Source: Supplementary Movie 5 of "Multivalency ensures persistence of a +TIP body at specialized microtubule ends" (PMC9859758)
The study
The authors purify three budding yeast proteins that act at microtubule plus-ends, Kar9, Bim1 (EB1 family) and Bik1 (CLIP-170 family), and test how they interact, alone and in mixtures, in the test tube and in yeast cells.

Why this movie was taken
It belongs to a set of time-lapse movies comparing single proteins and mixtures. There are no cells here, only recombinant protein in buffer in a chambered coverglass. Bik1 droplets were formed first, then Bim1 labelled with Atto-488-NTA was added. The view is a single greyscale panel, described as phase contrast (transmitted light), in one plane close to the glass; the grey levels do not report the fluorescent label. The methods for this assay give about 10 µM of each protein and 220 mM NaCl, without crowding agent. The printed clock runs from 0 to 45 s. There is no scale bar in the frames, and the exact moment of Bim1 addition relative to 0 s is not stated.

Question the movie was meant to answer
What effect, if any, does adding Bim1 have on pre-formed Bik1 droplets over time?

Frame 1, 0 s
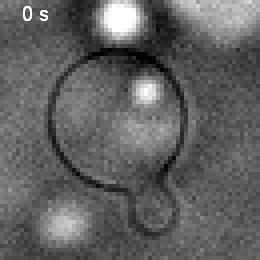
Bik1, recombinant and without cells or microtubules, has condensed into protein-rich droplets, and the experiment asks how they respond to Bim1. In yeast, both proteins act at microtubule plus-ends with Kar9, helping to position the spindle. Bik1 is a dimer, and earlier structural work shows that its CAP-Gly domains can bind the C-terminal tail of Bim1, also a dimer. Many weak contacts of this kind, including Bik1-Bik1 contacts, probably hold the condensed phase together. Added Bim1 could join and reinforce that network, loosen it by competing for binding sites, or leave it unchanged.

At 0 s the Bik1 phase is intact: one large droplet has a smooth, nearly circular edge, as expected when surface tension shapes a liquid. A smaller lobe is joined to it through a neck with no visible boundary across it, so the two interiors appear continuous. They may be fusing, or the lobe may be a bud or a stalled merger; one frame cannot say which. The bright round bodies around and over the large droplet are probably other droplets, some out of focus, and the small one within its outline may lie inside, above or below it. Transmitted light does not show whether Bim1 has already entered.

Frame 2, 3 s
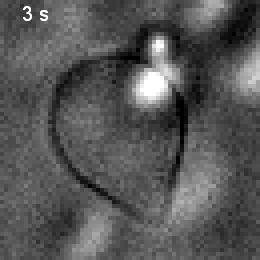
The Bik1 droplet is behaving as a deformable liquid. Within 3 s the lobe and its neck have been replaced by a single teardrop, whose flanks run almost straight to a tip where the lobe was. The neck has filled in, as expected when surface tension pulls two joined droplets into one, which weakens the idea of a stalled merger or a budding lobe. The pace is ordinary for this protein: in the companion movie of Bik1 alone, two large touching droplets also broaden their neck within about 3 s. Rounding is unfinished, and the upper left edge is now somewhat flattened. Flow from an addition could also be stretching the droplet: the neighbouring droplets have shifted and some look elongated, though defocus or motion may add to that.

The main body has kept its width, and the teardrop covers about the same area as droplet and lobe together, so there is no clear loss of condensed protein yet. No Bim1 label is in view, so nothing shows that Bim1 has arrived, unless its channel is not yet displayed. The outline fades at the tip, probably because the droplet thins or leaves focus there. The bright bodies now crossing the upper edge may be overlying or touching droplets; their identities cannot be followed across this gap.

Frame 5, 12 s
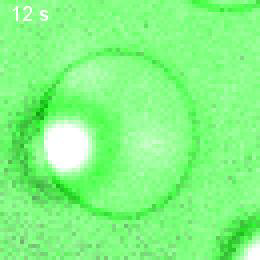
The Bik1 droplet has not dissolved, and labelled Bim1 has probably now reached it. No image was recorded at 6 s, probably because the light was blocked during the addition. By 9 s a strong second signal already fills the field, and it still covers droplet and buffer at 12 s; although the background describes transmitted light only, this is most likely Atto-488 Bim1 fluorescence. Bim1 therefore probably arrived between 3 and 9 s, unless this channel was simply switched on or rescaled, so the reshaping by 3 s need not reflect Bim1 action. The signal is too saturated to show whether Bim1 is enriched in the Bik1 phase.

This is probably the same droplet, since one of similar size lies in nearly the same place at 9 s. It had already relaxed from a teardrop to a slight oval, as a liquid would. It then rounded further and widened, to about a sixth wider than its main body at 0 s. Absorbing the small lobe would add only about 1% to the diameter of a sphere, so swelling as Bim1 and solvent enter, spreading on the glass, fusion with another droplet or a focus change must explain the rest. The opposite side from the smooth arc still tapers beside a bright body, perhaps an overlying or fusing droplet. The rim looks fainter, but the added signal could mask its contrast, so this is not yet evidence of dissolution.

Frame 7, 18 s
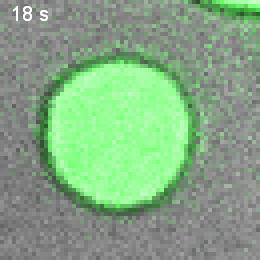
The Bik1 droplet now holds Bim1 at a much higher level than the surrounding buffer, so Bim1 partitions into the condensed phase, probably by binding Bik1. At 15 s the buffer has dimmed while the droplet has not, and by 18 s the signal remains strong throughout this droplet and its neighbour while the buffer is almost clear. This supports reading the signal as Atto-488 Bim1. The buffer cleared first on the side away from the neighbour, so a concentrated front of Bim1 was probably mixing away; uptake by droplets may have contributed, but the frames cannot separate the two. The label is saturated inside the droplet, so its even appearance does not show how Bim1 is distributed there, and a shell or gradient could be hidden.

The droplet stays round, with a sharp, darker rim. Its width is unchanged at 15 s and about 3-4% smaller at 18 s, which a focus change could account for, so dissolution is not evident. The taper noted at 12 s was probably an overlying droplet, since it vanished with the bright body. A bright, out-of-focus droplet lies beside this one at 15 s, but none remains in view at 18 s. The suspended droplets may have drifted away or begun to dissolve.

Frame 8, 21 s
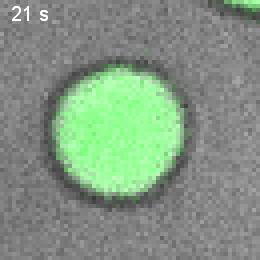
The Bik1 droplet is probably starting to dissolve while still loaded with Bim1. Its boundary has moved inward on all sides, by about 7% in diameter in 3 s, so drift alone cannot explain it. If the droplet is roughly spherical, that is about a fifth of its volume. This continues the slight decrease noted at 18 s and makes that change harder to dismiss, although the broader, softer rim means a focus shift may still contribute.

Bim1 binding probably occupies sites that Bik1 uses to hold its own network together, so that Bik1, perhaps with Bim1, escapes from the surface. Dilution by the added solution could act the same way. The droplet remains nearly round without fragmenting, as expected of a liquid losing material evenly.

Bim1 signal has almost vanished from the buffer and rim but stays high inside, supporting retention by Bik1. Its fade near the edge could reflect a thinner margin or loss of Bim1 there.

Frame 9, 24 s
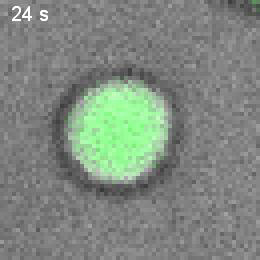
The Bik1 droplet is now clearly dissolving, and faster than before. Its boundary has moved inward on all sides around an unmoved centre, by about 15-20% in diameter in 3 s, so a third to a half of its volume is gone if it is roughly spherical. A focus shift could widen the soft rim but is unlikely to explain continued, accelerating shrinkage. The neighbour's edge has also receded and its Bim1 signal has dimmed, although drift could contribute there.

When escape is limited by diffusion, a droplet loses a constant area per unit time and its radius falls faster as it shrinks. Here the area lost was about one and a half times that of the previous 3 s, so something beyond small size has quickened the loss. The network may be weakening as Bim1 occupies more Bik1 contacts, or the surrounding solution may still have been changing as the addition mixed in; dilution of Bik1 is not excluded.

Bim1 remains concentrated inside, but its signal is no longer saturated everywhere and has paled in a wider margin, consistent with a thinning droplet and with Bim1 leaving along with Bik1. The speckle inside looks like image noise exposed by the weaker signal, not patches of Bim1. The buffer does not brighten, perhaps because the released protein is quickly diluted, although weak signal may fall below the display range. The droplet stays round, so surface tension still shapes it.

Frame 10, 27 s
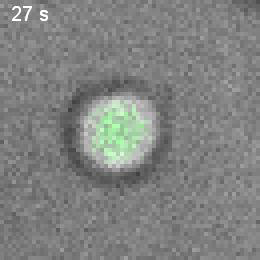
The Bik1 droplet keeps dissolving and is now losing its Bim1 signal. Its edge has again retreated on all sides around a fixed centre, by roughly 20-25% in diameter, so about half of its remaining volume has gone if it is near-spherical. The surface recedes about as fast as in the previous 3 s and the area lost is nearly the same, so the acceleration noted at 24 s has not continued. Constant area loss is what diffusion-limited escape predicts. The droplet stays round and whole.

Bim1 signal has become much weaker, falling smoothly from the centre to a margin with almost no label, although transmitted light still shows condensed material there. A spherical droplet is thinner toward its edge, and weak signal is cut off by the display, so thinning alone could produce this dome and margin. Bim1 may be leaving with Bik1, as expected if soluble Bik1-Bim1 complexes form, or ahead of it, but this is not evidence of a Bim1-free shell.

The neighbour's edge has receded until only its dark rim remains in view. With this droplet's centre fixed, whole-field drift is unlikely; shared shrinkage fits a general response to the added solution.

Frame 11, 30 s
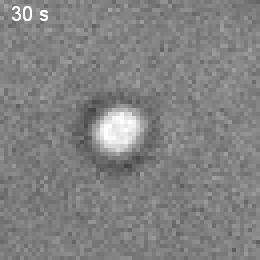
The Bik1 droplet is in rapid late-stage dissolution, and its Bim1 signal has dropped out of view before the condensate itself has gone. Its edge has again moved inward around an essentially fixed centre, by roughly 25-45% in diameter depending on whether the dark rim or the bright core is followed, so at least about 60% of the remaining volume has been lost if it is near-spherical. The surface recedes slightly faster than before, while the area lost per interval stays almost constant. That is the course expected of diffusion-limited escape, so this interval does not require further weakening of the network.

The droplet remains compact, nearly round and whole, so Bik1 is probably leaving molecule by molecule or in small complexes. Its brighter interior in transmitted light probably reflects lensing or focus, not denser protein.

Bim1 may have left with or ahead of Bik1. However, the droplet is now about as thin as the margin that already showed no label at 27 s, so what remains could simply lie below the display range; bleaching could add to this. The neighbour's rim has almost gone too, consistent with shared dissolution; without a buffer-only control here, dilution remains possible.

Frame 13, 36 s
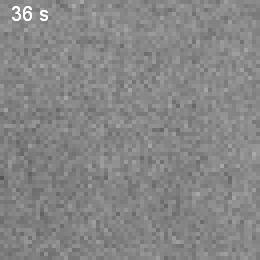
The last visible Bik1 condensate has disappeared, probably by dissolving completely. The droplet was compact and round at 30 s, was gone by 33 s, and has not reappeared at 36 s, so the final loss took no more than 3 s. Its radius must have fallen at least two to three times faster than in the preceding interval if the dark rim is followed. Diffusion-limited escape accounts for this without any new weakening of the network: the droplet's area had been falling at a nearly steady rate since 21 s, and that trend reaches zero at about 33 s. Sudden detachment or loss of focus cannot be excluded, but the steady shrinkage around a fixed centre makes dissolution likelier. The neighbour's rim has also gone.

No fragments or residue remain in view, so there is no sign of a solid-like, Bim1-resistant core. Bik1 is probably now dispersed, perhaps in soluble complexes with Bim1; assemblies too small to resolve would be missed. The movie supports dissolution after Bim1 addition, but cannot by itself separate Bim1 binding from dilution.

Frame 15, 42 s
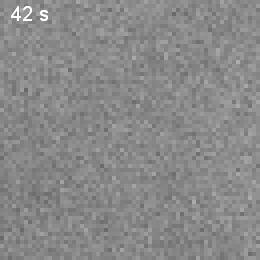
The Bik1-Bim1 mixture did not visibly change: no condensate has reappeared by 42 s, so the field has stayed empty for at least 9 s, with only pixel noise and no localized Bim1 signal. New droplets neither form here nor drift or settle in from elsewhere, which makes brief defocus of the last droplet a less likely reason for its loss, although a lasting focus change is not excluded.

The proteins are probably now in a one-phase, soluble state, where Bik1 no longer exceeds the concentration it needs to condense. Bim1 binding could raise that threshold by occupying contacts Bik1 uses for itself, while dilution could lower Bik1 below an unchanged threshold; both predict the same empty field. Such a short watch in so small a field cannot rule out slower re-condensation, or droplets surviving elsewhere in the chamber.

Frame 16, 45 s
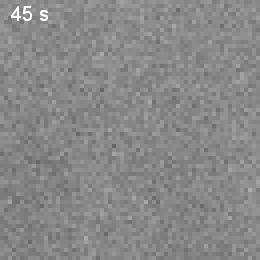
The Bik1-Bim1 mixture did not visibly change. No condensate has reappeared by 45 s, and the fine variation in the background is unrelated to that in the previous frame, as noise would be. The field has now stayed empty for at least 12 s, so the Bik1 droplet's loss looks lasting on this timescale, and no rapid re-condensation with Bim1 is seen.

Over the whole movie, the Bim1 signal appeared between 3 and 9 s, was clearly concentrated in the Bik1 phase by 18 s, and the droplet was gone by 33 s, roughly 20-30 s after Bim1 probably arrived. In the companion movie of Bik1 without this addition, a droplet keeps its size over a similar period, so Bik1 droplets do not simply fade under observation. Loading before shrinkage fits Bim1 entering the liquid and then occupying contacts that hold Bik1 together, probably leaving soluble Bik1-Bim1 complexes. The order of events does not prove this, because dilution, and any change in salt, would begin with the same addition. Adding matched buffer without Bim1, or a Bim1 unable to bind Bik1, would separate the two.

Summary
Bik1 condenses on its own into liquid droplets, probably held together by many weak Bik1-Bik1 contacts; in other work, condensation needs both its CAP-Gly domain and its C-terminal motif [PMC11782662]. At 0 s a large droplet is joined to a smaller lobe, and by 3 s the pair has drawn into a teardrop, as liquids do. A second signal, most likely Atto-488 Bim1, fills the field by 9 s, after a blank frame at 6 s, and the droplet rounds and widens up to 12 s. By 18 s the signal has nearly left the buffer but stays strong in the droplet, so Bim1 is concentrated in the Bik1 phase, probably by binding Bik1. The droplet then shrinks around a fixed centre, visibly by 21 s and faster by 24 s, after which it loses area at a steady rate. Its Bim1 signal weakens at 27 s and is lost from view by 30 s, while a small condensate remains. That condensate is gone by 33 s, and nothing re-forms by 45 s. Bim1 probably occupies contacts that hold Bik1 together, leaving soluble Bik1-Bim1 complexes, although the movie shows neither the contacts nor the complexes.

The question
After Bim1 arrives, the pre-formed Bik1 droplet first takes it up and then dissolves, within roughly 20-30 s. The movie answers the question partly. The loss itself is clear: the droplet is large and loaded at 18 s, smaller at 21, 24, 27 and 30 s, and absent from 33 to 45 s. The neighbouring droplet recedes over the same period and the out-of-focus droplets are gone by 18 s, which argues against a fault in one droplet. In the companion movies, a Bik1-only droplet keeps its size to 48 s, and condensates containing Kar9, Bim1 and Bik1 persist and merge over 120 s, so Bim1 does not dissolve Bik1-containing condensates in every mixture. Bim1 as the cause here is likely but not proven, because the added solution also dilutes Bik1 and may alter salt, and no buffer-only control is shown. Elsewhere Bik1 formed droplets at 5 µM in 250 mM NaCl and was kept dispersed in 500 mM NaCl [PMC11782662], so modest dilution from 10 µM seems less likely than Bim1 binding or raised salt. Only one small field is seen.

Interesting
Bim1 enters before the droplet shrinks. Bim1 may be first a guest, then a solvent, with the network failing once enough Bik1 sites are occupied. The CAP-Gly domain that binds the Bim1 tail is also needed for Bik1 to condense [PMC11782662], so direct competition is plausible. Theory says that a ligand dissolves a condensate when it prefers scaffold sites in the dilute phase [PMC8211317]; Bim1 could do so and still look enriched here, because Bik1 itself is so concentrated in the droplet. I am fairly sure of the order, less of the mechanism. Titrating Bim1, with unsaturated imaging of both labelled proteins and a binding-deficient Bim1, would test it.

The droplet widens by about a sixth between 0 and 12 s, more than absorbing the lobe explains. Swelling as Bim1 and solvent enter is possible, but confidence is low, because spreading, fusion with an overlying droplet or a focus change could do the same. Three-dimensional imaging through the addition would tell.

Shrinkage is even and leaves no visible residue, and from 21 s the area falls steadily toward zero at about 33 s. This suggests a liquid losing molecules from its surface at a rate set by diffusion once dissolution is under way. The loss of Bim1 signal before the condensate needs no early exit of Bim1, since a thinning droplet would drop below the display range. I am fairly sure of the pattern, less of what sets the pace. Radius-time curves for droplets of many sizes, with and without Bim1, would test it, and aged droplets would show whether hardening protects Bik1.

